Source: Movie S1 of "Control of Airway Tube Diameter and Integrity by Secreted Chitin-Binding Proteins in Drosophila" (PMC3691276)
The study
The authors study Obst-A and Gasp, two secreted proteins with predicted chitin-binding domains that are made by the cells of the Drosophila embryonic airways (tracheae). They examine mutants and embryos with extra protein to ask what the two proteins do in the airway tubes.

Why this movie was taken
It belongs to the overexpression experiments. A living, otherwise wild-type embryo at late stage 16 expresses Gasp-GFP in the trachea under btl-GAL4, without added Obst-A; a companion movie shows Gasp-GFP plus Obst-A. The grey signal is Gasp-GFP, which labels the tracheal lumen. The dorsal trunk (DT) is the thick tube crossing the frame; the thinner tubes joining it are not named in the caption. Single panel, wide-field fluorescence, 20x objective, made from Z-stack projections. One image every 10 min for 90 min (10 frames), with the time printed at lower right. No scale bar is visible in the frames seen.

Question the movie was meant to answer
How do the shape and width of the labelled tube behave over time when Gasp-GFP alone is overexpressed?

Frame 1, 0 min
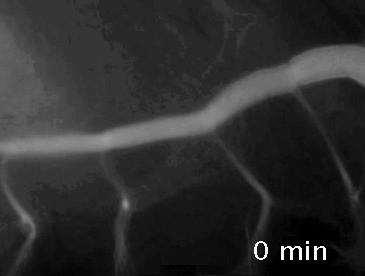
The tracheal airway is a tube one cell layer thick, whose epithelial cells secrete chitin and chitin-binding proteins across their apical surface into the lumen. In other studies, this matrix helps the cells coordinate tube diameter and length as the lumen expands; later the cells take up the luminal material and the tube fills with gas. Here btl-GAL4 makes the tracheal cells produce extra Gasp-GFP on top of their own Gasp and Obst-A. The experiment asks whether surplus Gasp alone disturbs tube width or shape, for instance by making the lumen bulge or narrow.

At the start, the cells have already secreted Gasp-GFP into a continuous, open lumen: the signal fills the dorsal trunk fairly evenly from edge to edge, as expected before luminal protein clearance. The trunk has smooth walls and bends gently, widening steadily toward one end, probably posterior, since the trunk normally widens that way. Slight notches near two branch bases may mark fusion joints between neighbouring segments. The thin side branches, probably transverse connectives, also carry Gasp-GFP, with local bright spots where material may be concentrated or branches overlap. The reporter outlines luminal content, not cell borders, so lumen width is what we can follow.

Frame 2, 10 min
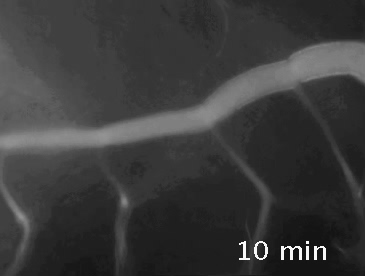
The tracheal cells may already be letting the lumen widen: the two widest trunk segments are about 5-8% broader than 10 minutes ago, the middle one about 4%, and the narrowest is unchanged. Such small steps are close to what edge sharpness and brightness could produce, so one interval cannot establish growth. The tube does not bulge locally, pinch or kink, and Gasp-GFP still fills it from end to end, so the epithelium has not begun a detectable clearance of luminal protein.

The trunk moves dorsally and the side branches shift by differing amounts while staying connected. This is more likely the embryo moving or rolling, perhaps through muscle contractions, than the tube remodelling. Dimming of the bright spot on one side branch and fading of the fine dorsal branches could come from the same focus change, so neither is good evidence of protein loss.

Along the widest segment, a fine Gasp-GFP rim is a little clearer at the lumen edge. It might be protein held in the chitinous matrix near the apical surface, but sharper focus would look the same.

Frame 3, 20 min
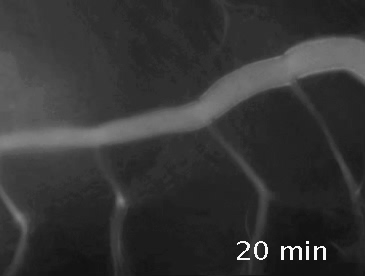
The tracheal epithelium is widening its lumen smoothly. The middle segment is now about a tenth broader than at the start, the segment beyond it about 14% and the widest about 7%, while the narrowest lags. A tube whose wall is one cell thick can do this only if its cells enlarge or flatten their apical surfaces together; in other work the trunk expands in diameter without changing cell number [PMC2276865]. The step between the two widest segments stays at the branch base without ballooning, so surplus Gasp is not producing local dilations. The wide end has shifted dorsally while the narrow end has hardly moved, which fits the embryo tilting better than the tube lengthening.

The Gasp-GFP rim persists on the ventral side of the widest segment. It is weaker along the dorsal side there, yet now visible along the dorsal edge of the neighbouring segment. Such patchiness suggests that tilt or focus affects what we see, though some Gasp may be bound to chitin near the apical surface. The lumen signal looks dimmer but remains continuous; spreading through a wider lumen, bleaching or focus could explain this, so it does not show that the cells have started clearing the protein.

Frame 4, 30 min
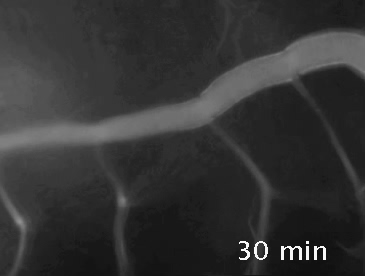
The tracheal epithelium keeps expanding its lumen, and the growth has moved toward the narrower part of the trunk. The middle segment gains about 9% in these 10 minutes and the narrowest about 5%, while the two widest segments gain 3% or less. Expansion may therefore finish first in the wider, probably posterior, segments, although their sharper focus also makes their edges easier to place. The tube stays smooth, and the step between the two widest segments does not balloon, so surplus Gasp alone still leaves its shape regular. The wider end of the trunk has moved dorsally more than the narrow end, with its branches still attached, which looks like the embryo tilting or rolling slightly.

Fine dorsal branches show Gasp-GFP more clearly again, so their earlier fading was probably a focus effect rather than protein loss. The rim now persists along the ventral edge of the widest segment for a third frame and also traces its dorsal edge. This makes Gasp retained in chitin-rich matrix beside the apical surface somewhat more plausible, though edge optics could contribute. The trunk lumen remains filled, with no clear sign of protein clearance.

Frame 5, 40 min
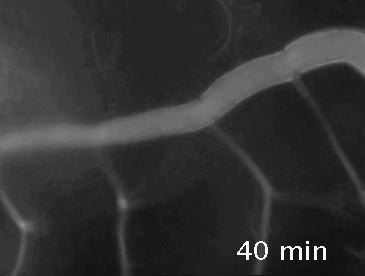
The tracheal cells have nearly completed a marked widening of the trunk. After 40 minutes the middle segment is a little over a quarter broader than at the start, its neighbour on the wide side about a fifth, the narrowest about a sixth and the widest about a tenth. Over the last 10 minutes only the two narrower segments still gained clearly, by about 6% each. The widening is even along each segment, without ballooning, so apical surfaces probably grow in a coordinated way along the trunk. The narrow end has settled slightly ventrally while the wide end has edged dorsally, with the branches still attached; the embryo probably tilted.

The notches on the dorsal side, opposite the branch bases, are crisper but not clearly deeper. They fit stable joints between segments, probably the fusion sites, better than new constrictions. The Gasp-GFP rim now also follows the ventral edge near the central bend. Because it appears where the edges sharpen and is missing from the blurred narrow end, its spread is probably a focus effect rather than new deposition, although matrix-bound Gasp could still underlie it.

Gasp-GFP still fills the trunk, so clearance is not evident.

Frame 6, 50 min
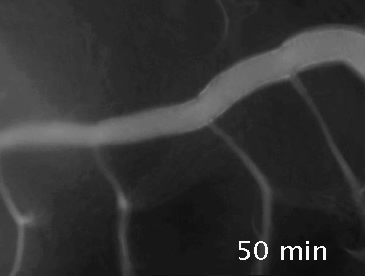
The trunk's widening is levelling off: each segment gains no more than about 2% in these 10 minutes, after much faster growth in the middle segment earlier. The lumen stays regular, without bulging or constriction, while two joints bend by about 3 degrees more, which slight lengthening or embryo tilt could produce. The trunk moves slightly dorsally while its side branches shift by differing amounts. The branch from the central bend now curves more smoothly, probably because the embryo tilted or its body wall moved, since its calibre and connection to the trunk are unchanged.

The Gasp-GFP rim weakens along the widest segments but remains near the central joint, and the dorsal notch at the next joint softens with it. Losing both together fits a focus change, so the rim is weak evidence for matrix-bound Gasp. One side branch's faint offshoot fades while another's, nearer the narrow end, sharpens, which also favours tilt or focus over protein loss. The trunk lumen stays evenly filled, which argues against clearance having begun.

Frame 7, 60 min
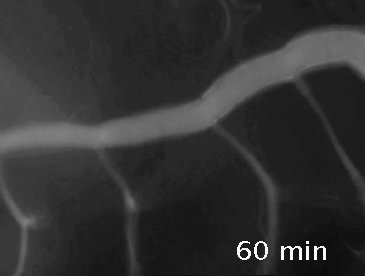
The tracheal epithelium has stopped widening the trunk measurably: at one hour each segment matches its width 10 minutes earlier and keeps the broader calibre it reached over the first 40-50 minutes. The bends and the step between the two widest segments keep their shape, so the expansion ends without local bulging or constriction.

Most of the network moves toward the wide, probably posterior, end, least at the trunk's narrow end. Most side branches shift farther at their ventral bends than at their bases on the trunk, without detaching. The trunk shows no matching stretch or buckling, so the embryo probably rolled or its body wall moved.

Just ventral to its bright spot, one side branch looks broader and less sharply defined. It was at least as broad, with several strands, during the first 20 minutes and narrower at 40-50 minutes. Such a reversible change fits defocus or a second tubule lying across it better than dilation.

The Gasp-GFP rim fades further along the trunk, which again favours focus over a stable matrix-bound layer. The lumen remains evenly filled, so clearance is still not evident.

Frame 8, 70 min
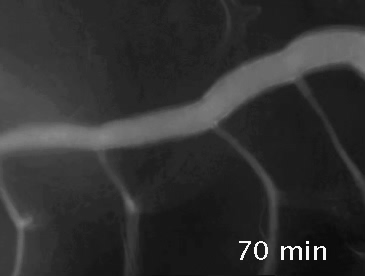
The tracheal epithelium keeps the trunk at the broader calibre reached by 50 minutes. The segment widths, bends and step between the two widest segments almost overlay those of the previous frame, so the lumen holds its size without bulging or narrowing. It stays evenly filled with Gasp-GFP, again without evidence of clearance.

The narrow-end branch shifts back toward that end, partly reversing its last displacement while the trunk barely moves. This favours body-wall movement or embryo tilt over branch growth.

The side branch that had broadened ventral to its bright spot now looks wider and fainter, with a thin strand diverging along one edge, much as it did in the first frames. This strengthens the idea of overlapping tubules, or of movement between planes of the Z-stack, over swelling of one lumen: the same branch keeps its width nearer the trunk, and its neighbours do not widen. Local dilation is unlikely but not fully excluded.

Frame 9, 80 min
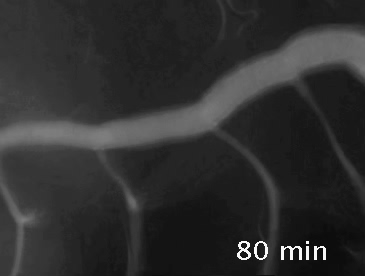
The tracheal epithelium still holds the expanded calibre at 80 minutes: the segments, their bends and the step between the two widest ones nearly overlay the previous frame at half brightness. The edges of the wider segments have softened, and a dimmer fringe now lies outside both walls. Defocus is the simplest explanation, although weak Gasp-GFP in the cell layer would look similar, so the fringe should not be read as renewed widening. The narrow-end segment arches slightly more dorsally and looks slimmer because the haze beside it has faded, but its width has not clearly changed, so constriction is unlikely. The notch at its joint with the next segment is clearer, as expected if focus has moved toward that end.

The side branches stay attached to an almost stationary wide trunk; the one from the central bend follows a smooth curve in place of its original elbow, probably because the body wall or embryo moved. Ventral to its bright spot, another branch remains broad, with its accompanying strand now less separate. That changing separation fits overlapping tubules, though dilation is still not excluded.

Gasp-GFP fills the trunk evenly, so the cells show no clear sign of clearing it.

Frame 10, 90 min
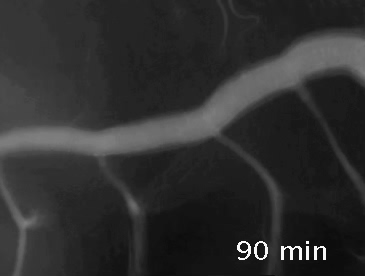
The tracheal epithelium ends the 90 minutes with a wider trunk than it began with, at the calibre it has held since about 50 minutes: roughly 30% wider in the middle segment, 15-20% in its neighbours and about a tenth or less in the widest. The taper is therefore shallower, while the joints and the step between the two widest segments remain and no segment bulges or pinches. Widening this smooth suggests that the cells still coordinate their apical surfaces under surplus Gasp, but without a control embryo it cannot be credited to Gasp. The bend at the joint beside the narrowest segment has sharpened from about 9 to 18 degrees, through slight elongation or tilt.

The trunk and its side branches move ventrally together, so the embryo probably rolled. The branch from the central bend remains curved, with only a slightly sharper elbow than 10 minutes ago and a much softer one than at the start. The branch ventral to the bright spot stays broad with faint strands along it, leaving overlap likelier than dilation.

Faint cross-striations in the widest segment could be taenidial ridges, which other work first detects at late stage 16 [PMC4764556], but its blurred edges and this one frame cannot establish that. Gasp-GFP still fills the lumen, so neither protein clearance nor gas filling is evident.

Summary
Tracheal cells form a one-layer tube and secrete chitin and chitin-binding proteins into its lumen. In other studies, this apical matrix helps the cells coordinate lumen expansion. Here the cells fill that lumen with Gasp-GFP from 0 to 90 min.

The lumen widens smoothly and then stops. The middle trunk segment gains about 4% in width by 10 min, 10% by 20, 20% by 30 and 28% by 40, then stays near 30% above its start. Its neighbour on the wide side gains most of its 15-20% by 20-30 min, the narrowest reaches about 20% by 50 min, and the widest gains only about a tenth. The taper becomes shallower, the joints remain, and no local bulge forms. Focus changes, but defocus of the size seen does not reproduce the gain in the middle segment.

The side branches shift while staying attached, and the branch from the central bend loses most of its sharp elbow; body-wall movement or embryo rolling probably explains both. The lumen stays filled, so neither clearance nor gas filling is evident by 90 min.

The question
With Gasp-GFP alone overexpressed, the dorsal trunk keeps a regular, continuous shape and widens along its length over about 40-50 min before holding a steady calibre. No frame shows irregular ballooning, constriction, collapse or marked excess bending. In the companion embryo, with Obst-A added, one segment roughly doubles in width between 20 and 60 min, pinched at its joints, and then collapses, so a dilation of that kind would have been obvious here.

The movie answers the question for shape and relative width, not for absolute size, because there is no scale bar. It cannot show that surplus Gasp causes the widening. Wild-type trunks nearly complete diametric growth within 3.5 h of stage 14, at about 0.7 µm per hour [PMC2276865]. The 20-30% gain within 40 min here looks fast and late by comparison, but stage, marker and segment differ, so control embryos are needed. Each condition is shown by one embryo.

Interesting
1. The trunk widens by up to 30% while the spacing of its branch bases changes by only a few per cent, so diameter grows with little elongation. Confidence is fairly high for the widening and moderate for the length, since tilt alters it. Confocal cross-sections with an apical membrane marker, in Gasp-overexpressing and control embryos, would show whether apical surfaces expand.

2. Expansion seems to finish first in the wider, probably posterior, segments and later in the narrower ones. Confidence is moderate to low, because the wider segments came into sharp focus first and the narrowest stays blurred. Measuring many segments in refocused stacks would test for a wave along the trunk.

3. As the wider segments expand, Gasp-GFP changes from brightest along the centre to a flatter distribution with an edge rim at 10-50 min. In other work, the central chitin filament loses density and taenidia first appear near the wall from late stage 16 [PMC4764556], so matrix may be loosening and building up at the wall. Confidence is low, because sharper focus gives the same look; the faint cross-striations at 90 min could also be a compression artefact. Confocal imaging with a chitin probe would test both.

4. The narrowest segment, nearly straight at 0 min, arches gently dorsally from 30 min, and the bend at its joint rises from about 9 to 18 degrees. Slight elongation between anchored joints could do this, but embryo tilt is at least as likely. Confidence is low. Measuring its three-dimensional centreline against fixed body-wall landmarks would separate the two.

